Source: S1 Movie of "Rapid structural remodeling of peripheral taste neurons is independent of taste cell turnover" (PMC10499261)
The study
Taste bud cells are constantly replaced, so the nerve endings they signal to must connect with new cells. The authors use two-photon microscopy in living, anaesthetised adult mice to image the same taste axon endings (arbors) repeatedly in taste buds of the front of the tongue, and ask which parts of their structure are fixed and which are not.

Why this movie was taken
It is the full series for one example arbor from the 10-day experiment in untreated mice (the caption says Fig 3A, but the text links it to Fig 2A). Mice are TrkB-CreER:tdTomato with Sox2-GFP; a low tamoxifen dose labels only a few taste neurons. Bright signal is tdTomato in the arbor, shown in grey; faint background comes from the surrounding tissue. Single panel, X-Y view, parallel to the tongue surface. One time point every 12 h, each shown for 0.5 s; printed clock in hours, T0 to T228. No scale bar.

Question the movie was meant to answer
Does the shape of a single taste arbor, including its number of terminal branches, change or stay the same over 10 days, and if it changes, where and how often?

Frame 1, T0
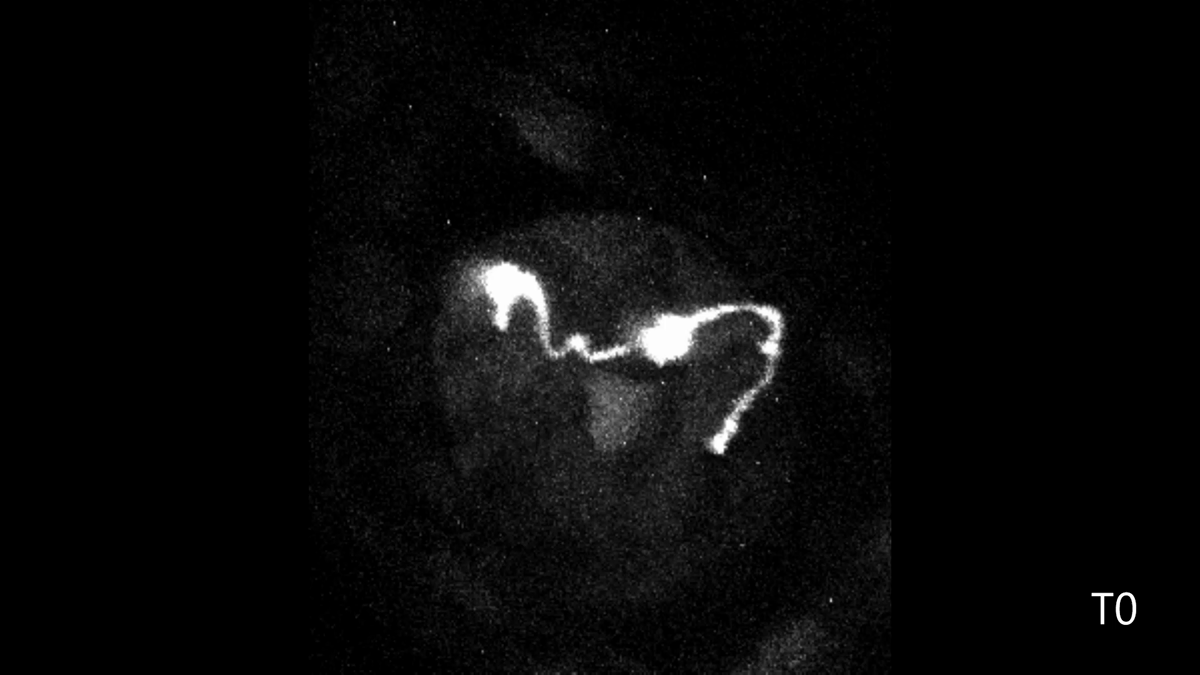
A single taste neuron's axon ends here as a branched arbor inside a fungiform taste bud, whose rounded outline shows faintly around it. The cell body lies far away in the geniculate ganglion. From other work, such axons enter at the bud's base and climb between dozens of elongated taste cells, some of which they contact to receive taste signals. Those cells turn over with half-lives of about 8 days (type II) to 22 days (type III) (PMC11642993) and are replaced from Sox2-expressing progenitors at the bud's margin, so a long-lived neuron must keep finding new partners. Sparse TrkB-CreER labelling isolates this arbor, and the 12-hour series asks whether its branches are a fixed scaffold or are remodelled as cells turn over.

At T0 the arbor already spans much of the bud. A thin, beaded process links a thick, hooked portion near one edge to a bright central mass, from which a long branch runs to the opposite side, turns back and stops at a slightly swollen tip. Two free ends are clear: that tip and the hook's short end. Because we look down the bud's long axis, the bright masses are probably fibres running up or down through the bud. They could hide further endings, and one of them, or a fibre beneath the linking process, must be the parent axon coming up from below, so a bright mass need not be a terminal. One time point cannot show which tips are growing, retracting or stably connected.

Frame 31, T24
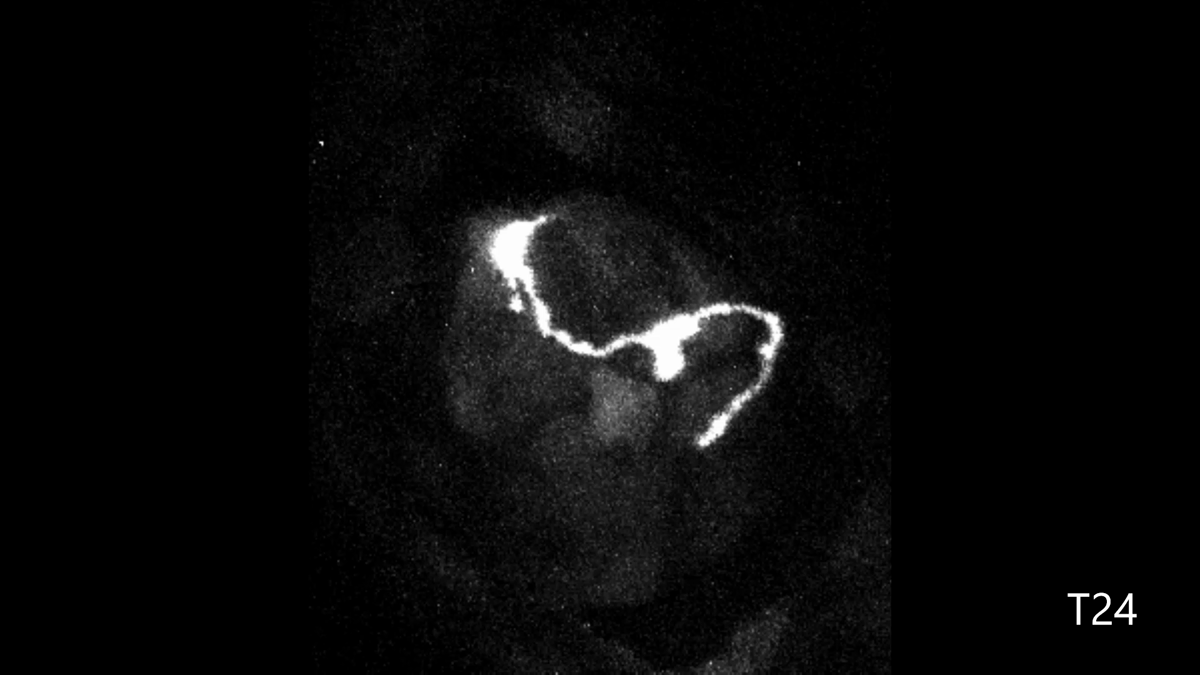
The arbor remodels at its ends over this first day while keeping its backbone. From the thick portion at the bud's edge, a small bump at T12 becomes by T24 a thin, tapered process running along the bud margin, probably a new or lengthening terminal branch. Beside it, the hook's short arm thins to a fine thread with a beaded tip, which could be early retraction, though the arm has not clearly shortened. Such growth and loss, probably driven by local cytoskeletal assembly and disassembly, would let the neuron sample different taste cells without rebuilding the arbor.

The long branch keeps its bend and the swelling just beyond it. Its tip sits slightly farther back at T12 and farther out at T24, too little to call directed growth. The linking process loses its kink by T12, and the central mass resolves into a blunt stub. Because the bud's outline also shifts, tilt of upright fibres could explain the stub and part of the straightening.

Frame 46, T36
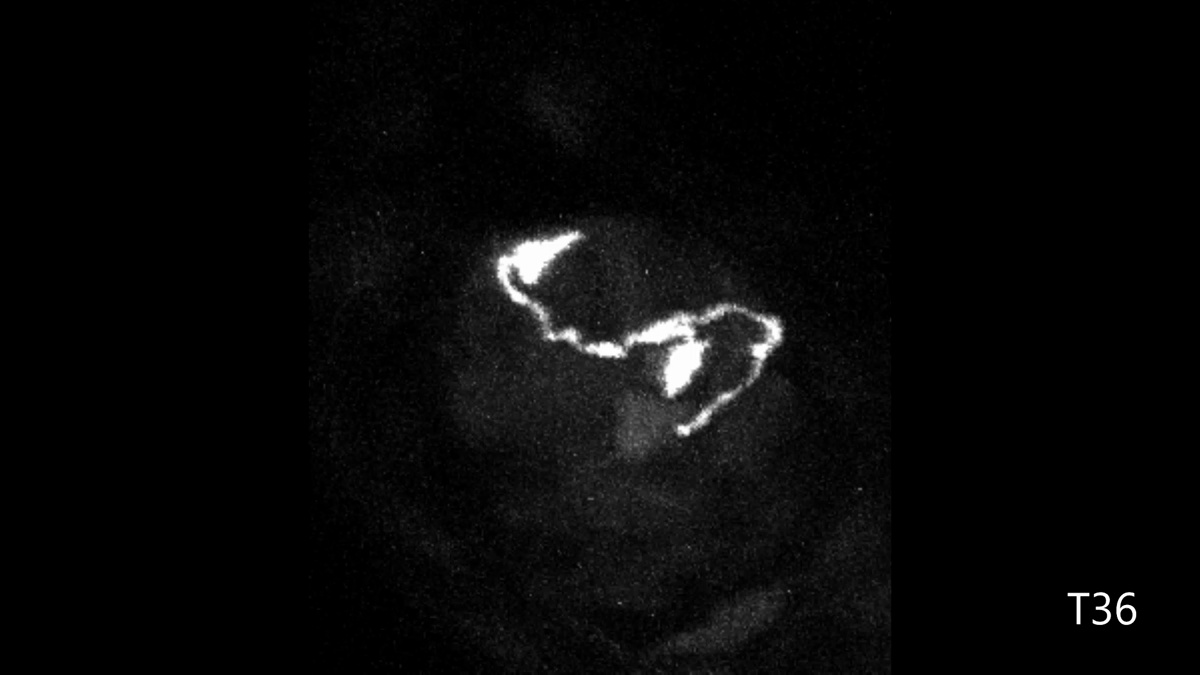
The arbor has probably lost one terminal branch while keeping its backbone. The hook's short arm, a beaded thread at T24, is no longer visible, which supports the earlier suspicion of retraction, although it could be hidden behind the thick portion. On that same portion, the process along the bud margin is now broader and reaches farther, so one ending may grow while its neighbour withdraws, exchanging access to one set of taste cells for another.

Part of that apparent growth could be tilt, since the thick portion and the central mass now both look drawn out along a similar diagonal, as upright fibres would if the bud leaned. The central stub now appears as an elongated body on a narrow neck, more like a separate branch seen obliquely.

The long branch keeps its bend and swelling, but its tip is thinner and lies closer to a faintly bright cell; contact cannot be judged. The linking process is wavy again, so its earlier straightening was not lasting remodelling.

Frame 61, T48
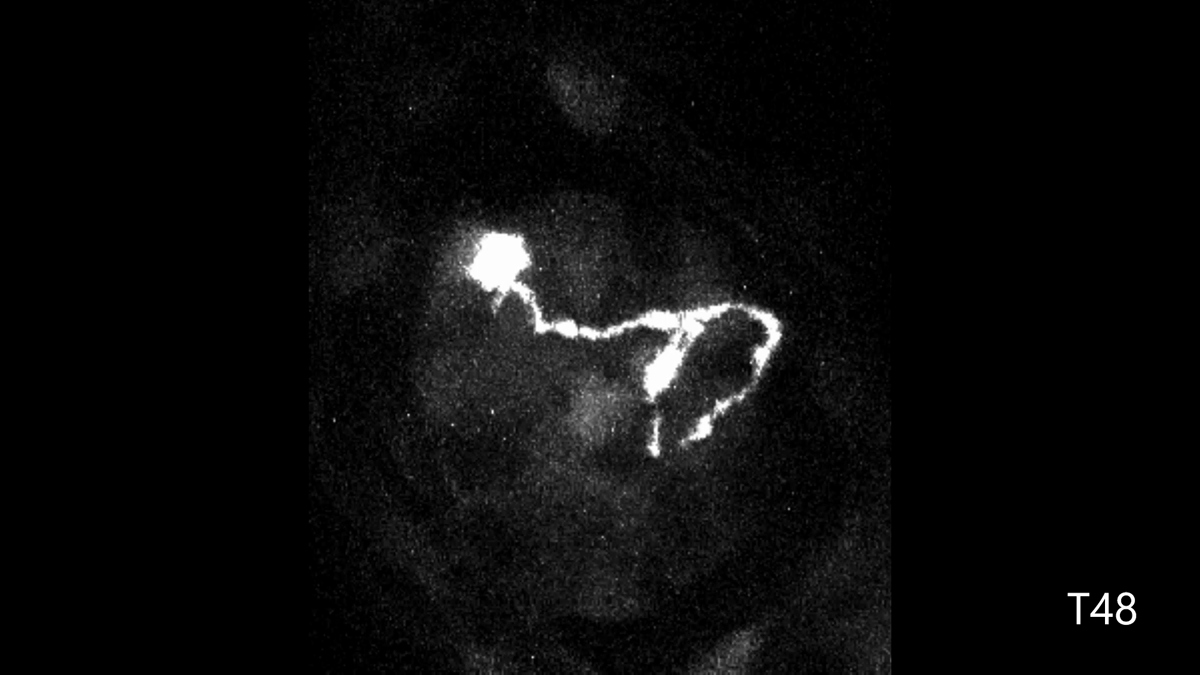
The arbor now shows a candidate new terminal branch on its central portion. A thin process with a small terminal bulb lies beyond the central body, which remains joined to the backbone by a neck. A faint gap separates the two, so the connection is inferred. The bulb could be a growing tip exploring between taste cells or a swelling at a resting end, and 12 hours is enough for an axon to extend this far.

Tilt is a strong alternative: the edge portion has collapsed into a compact mass while the central body has lengthened the opposite way, as if the tops of upright fibres had shifted together. That weakens my reading of growth along the bud margin, and a short spur beside the edge mass means the hook's arm may have persisted, so its loss at T36 is uncertain.

The long branch keeps its bend and nearly its reach, with a new swelling just behind a tapered tip, perhaps local redistribution of axonal contents. The backbone persists.

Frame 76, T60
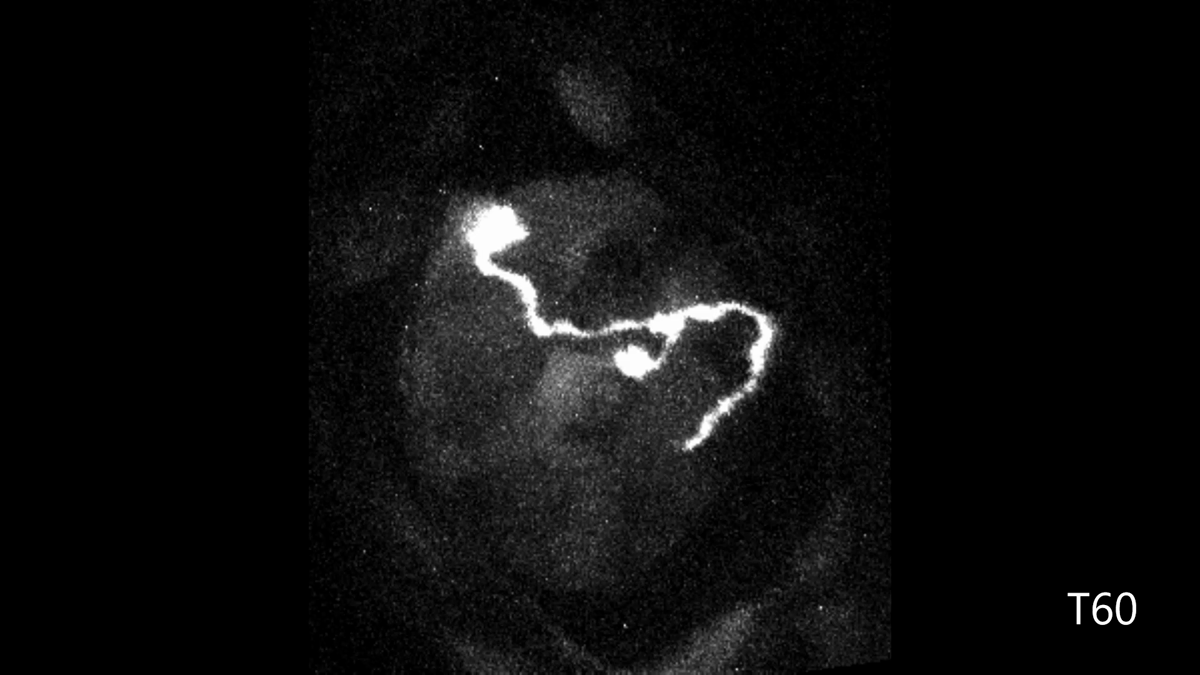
The arbor probably withdrew its newest terminal branch this interval, while its backbone stayed put. The thin process and bulb beyond the central body at T48 are gone, and that body is now a compact knob on a slender, curved neck. If real, a process that appeared and vanished within a day fits exploratory growth, perhaps retracting because it formed no stable contact with a taste cell. But a fibre now seen end-on would also look like a knob and could hide its own tip, so loss is not certain.

At the bud's edge, the spur is no longer distinct. The linking process now meets the mass about where the spur was and may overlie it, so the fate of the hook's arm remains open.

The long branch keeps its bend and reach, but the swelling behind its tip has evened out, supporting transient redistribution of axonal contents rather than growth. Its stable end contrasts with the changing side branches.

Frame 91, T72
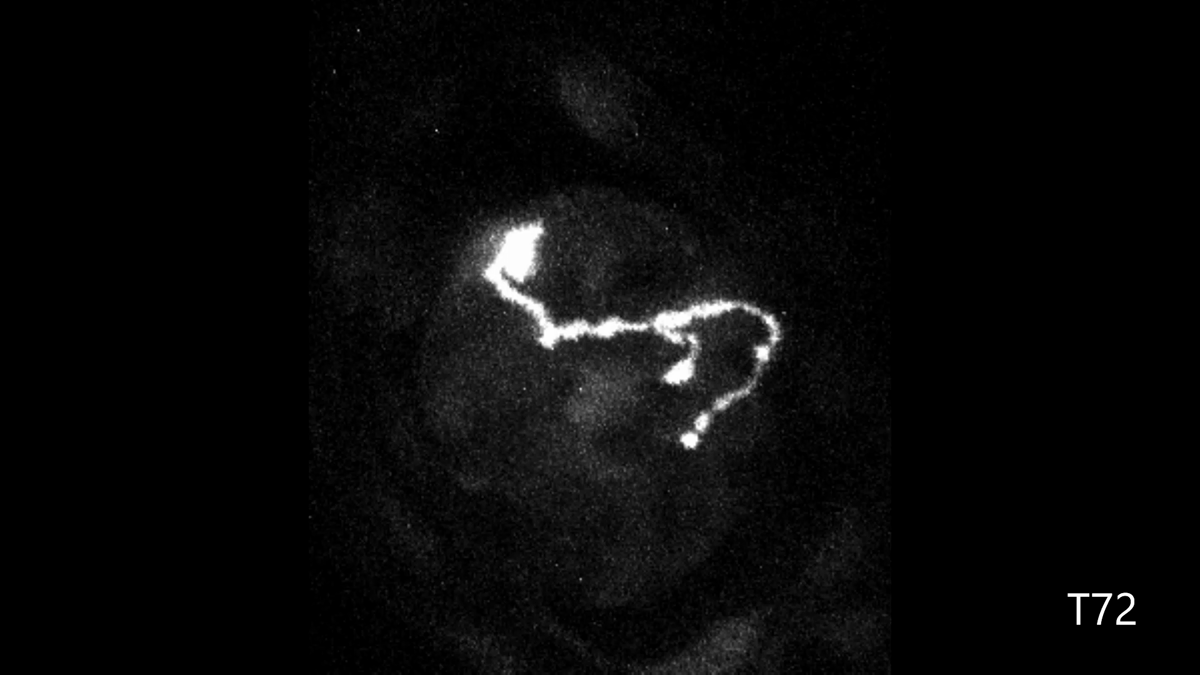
The arbor shows no clear gain or loss of a terminal branch this interval. Instead, it seems to redistribute material along an ending that stays in place. The long branch keeps its bend and reach, but its shaft is now thin and beaded, with a round bulb at the tip where it had been thick and tapering. Dimmer signal overall could make the shaft look thinner, but not create a brighter tip. Organelles or cytoplasm have probably gathered into swellings, which could precede retraction or mark a resting contact; neither can be told yet.

The central branch persists as a smaller, wedge-shaped ending on a longer, hooked neck. The process seen beyond it at T48 has not returned, which modestly favours its loss. This ending and the edge mass have both shifted toward the long branch's side of the bud, so leaning fibres probably explain much of their new shape. A cleft now separates the edge mass from the linking process except at one corner, but the hook's arm still cannot be identified.

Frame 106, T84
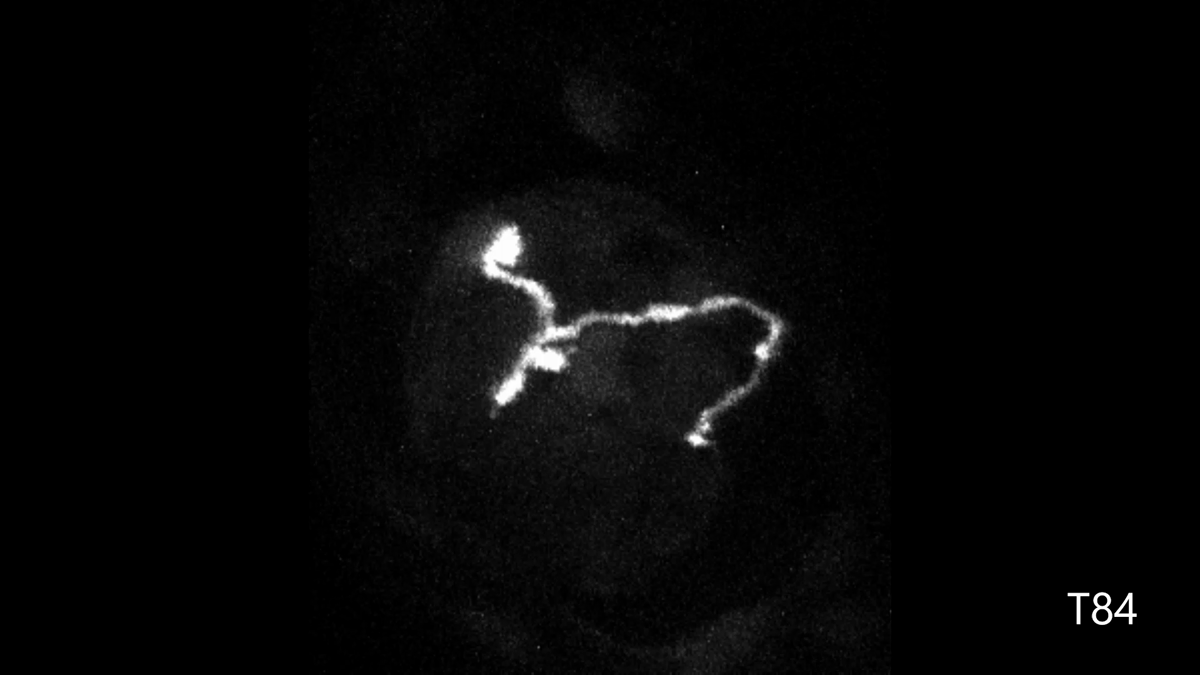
The arbor makes its largest rearrangement so far: one side branch is gone and another has appeared within 12 hours. The central branch and its hooked neck have left only a swelling on the backbone near their former origin. The whole picture is about half as bright, but the fine shafts still show and nothing above background remains where that thick branch lay, so dimming does not explain its absence. At the bend of the linking process, where T72 showed just a small bump, a branch now carries two thick endings, each with a faint, thin tip. The neuron has probably withdrawn one ending and extended others toward different taste cells, with the fine tips perhaps still exploring.

The gain is less secure than the loss. An upright fibre rising under that bend, even the parent axon itself, could have leaned into view, and the unmoved long branch does not exclude this, because a branch lying flat would barely shift. The old and new side branches leave the backbone about a third of the bud's width apart, so one branch point sliding along it is less likely.

The long branch keeps its reach while its round tip becomes a small, flattened foot, so the T72 bulb did not herald prompt retraction. The edge mass, allowing for the dimmer picture, keeps about its size and stays joined to the linking process.

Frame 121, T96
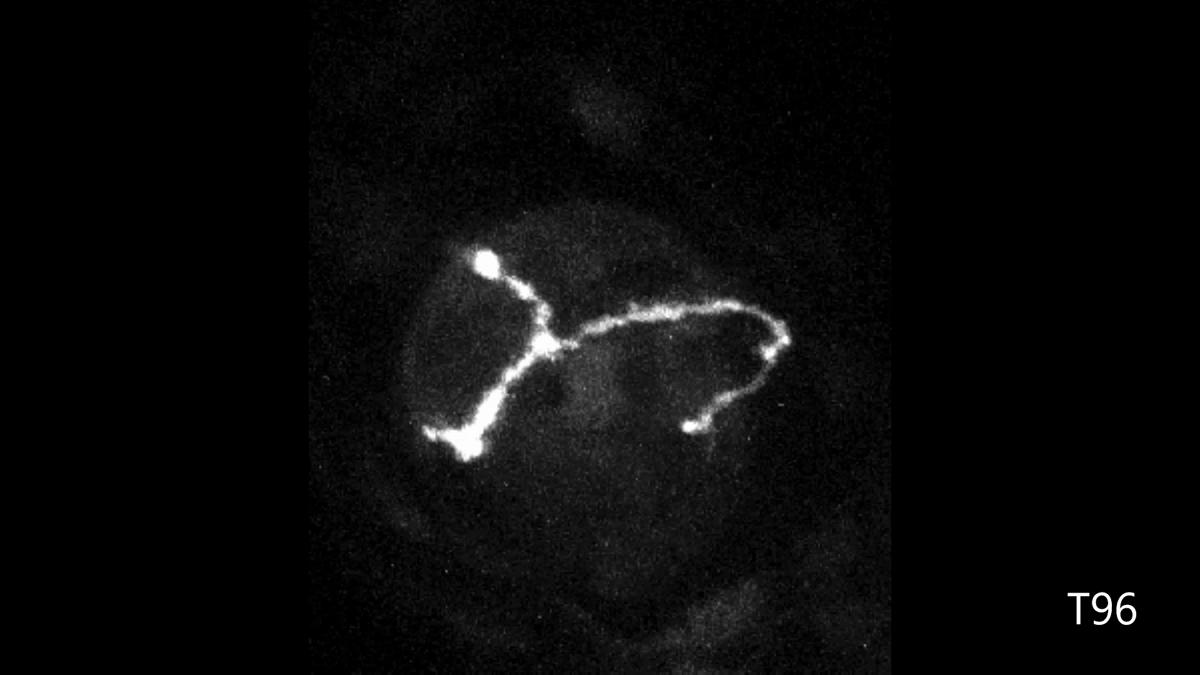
The arbor's newest side branch now dominates this side of the bud while the older edge mass shrinks. The newcomer has lengthened toward the bud margin and forked near its end, with a blunt swelling and a thin, tapered process running outward. The second thick ending at its base is gone, leaving a swollen branch point. The edge mass, about halved in area, is reduced to a round knob on a beaded process. The neuron has probably extended one ending while drawing material out of its neighbours, though the newcomer's two endings may instead have been carried outward on a longer shared stem.

Tilt remains a serious alternative: the knob has shifted its far end in roughly the same direction and by a similar distance as the newcomer, as upright fibres would if the bud leaned, while the flat-lying long branch would barely move. A knob may also be a fibre seen more nearly end-on. The sideways process is harder to explain this way.

The long branch keeps its bend and most of its reach. A faint thread beside its tip could be a fine exploratory process.

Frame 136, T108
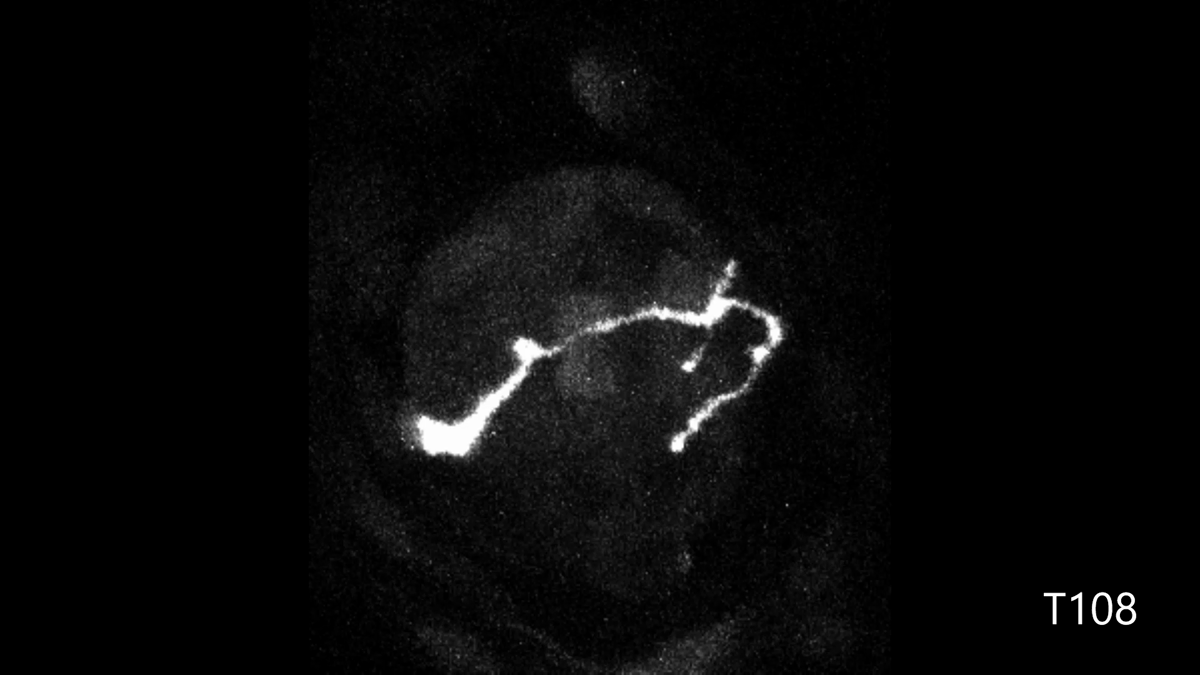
The arbor rearranges at both ends of its backbone, losing a long-standing ending and adding two fine ones in 12 hours. The beaded process with the round knob, the remnant of the edge mass present since T0, is gone, leaving only a stub at the branch point. That takes the outer part of the original linking process with it, so this portion was probably not permanent scaffold. The knob had already shrunk by T96, which fits withdrawal in steps. An upright fibre seen end-on could mimic this, but the neighbouring branch keeps its course and its tip shifts slightly outward, so a simple lean of the bud fits poorly.

The axon must still reach its ganglion, so its trunk has to run down through what remains, most likely the broad bright mass that now fills the opposite branch's fork. That branch, which came into view at T84, may therefore include the parent axon and need not be wholly new growth.

Just before its bend, the long branch gains a thin process pointing toward the bud margin and a fainter one pointing inward with a small bulb. They may be new sprouts sampling nearby taste cells, or one fibre crossing the shaft. This long branch, so far the stable part, can apparently also sprout. Its own tip reaches slightly farther, and the thread beside it is no longer visible, consistent with brief exploration.

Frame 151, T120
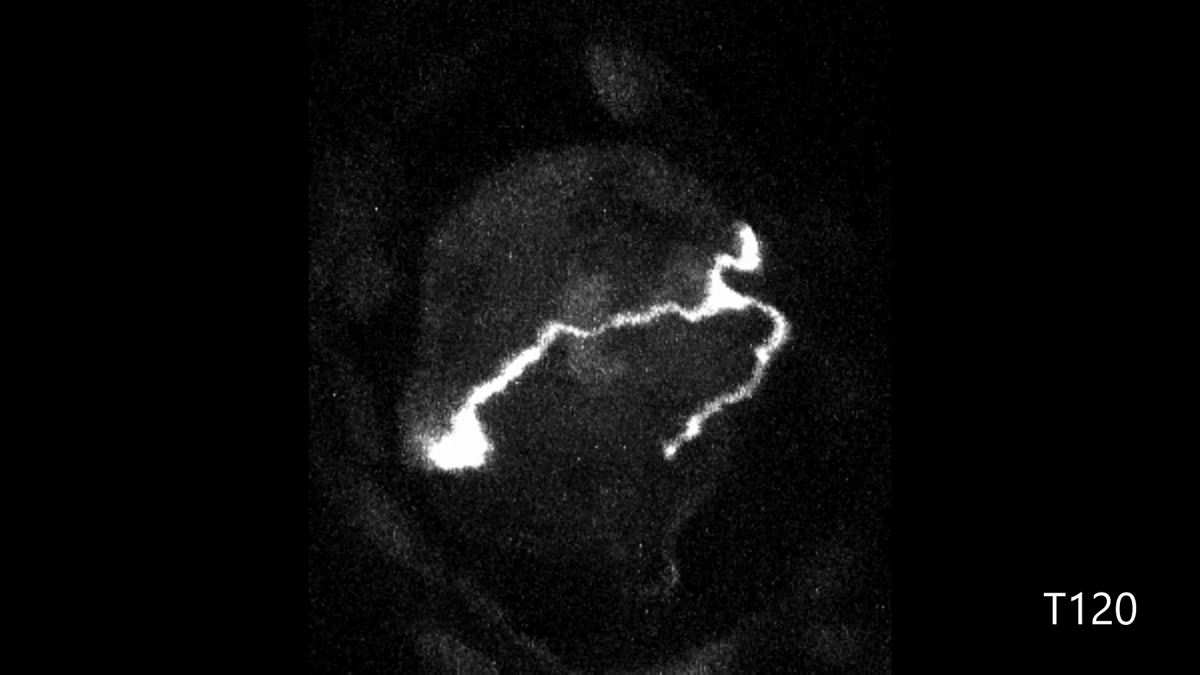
Of the two fine processes that appeared together by T108, the arbor has kept and enlarged one and apparently lost the other. The outward one, a faint thread then, is now a thick, winding branch with a hooked end at the bud margin and a broad triangular base on the shaft. The inward one and its bulb are no longer visible. The neuron has probably moved cytoplasm and cytoskeleton into the surviving sprout, perhaps because it met a suitable taste cell, though no contact can be seen. The bud's upper margin has shifted the same way, so some of the apparent reach may be tilt, but that would not readily explain the thickening.

On the other side, the stub left by the lost knobbed process has smoothed into a simple bend, supporting true retraction at T108 over a fibre seen end-on. The neighbouring ending is more compact, perhaps viewed more steeply. The long branch keeps its bend and reach, with a slimmer tip.

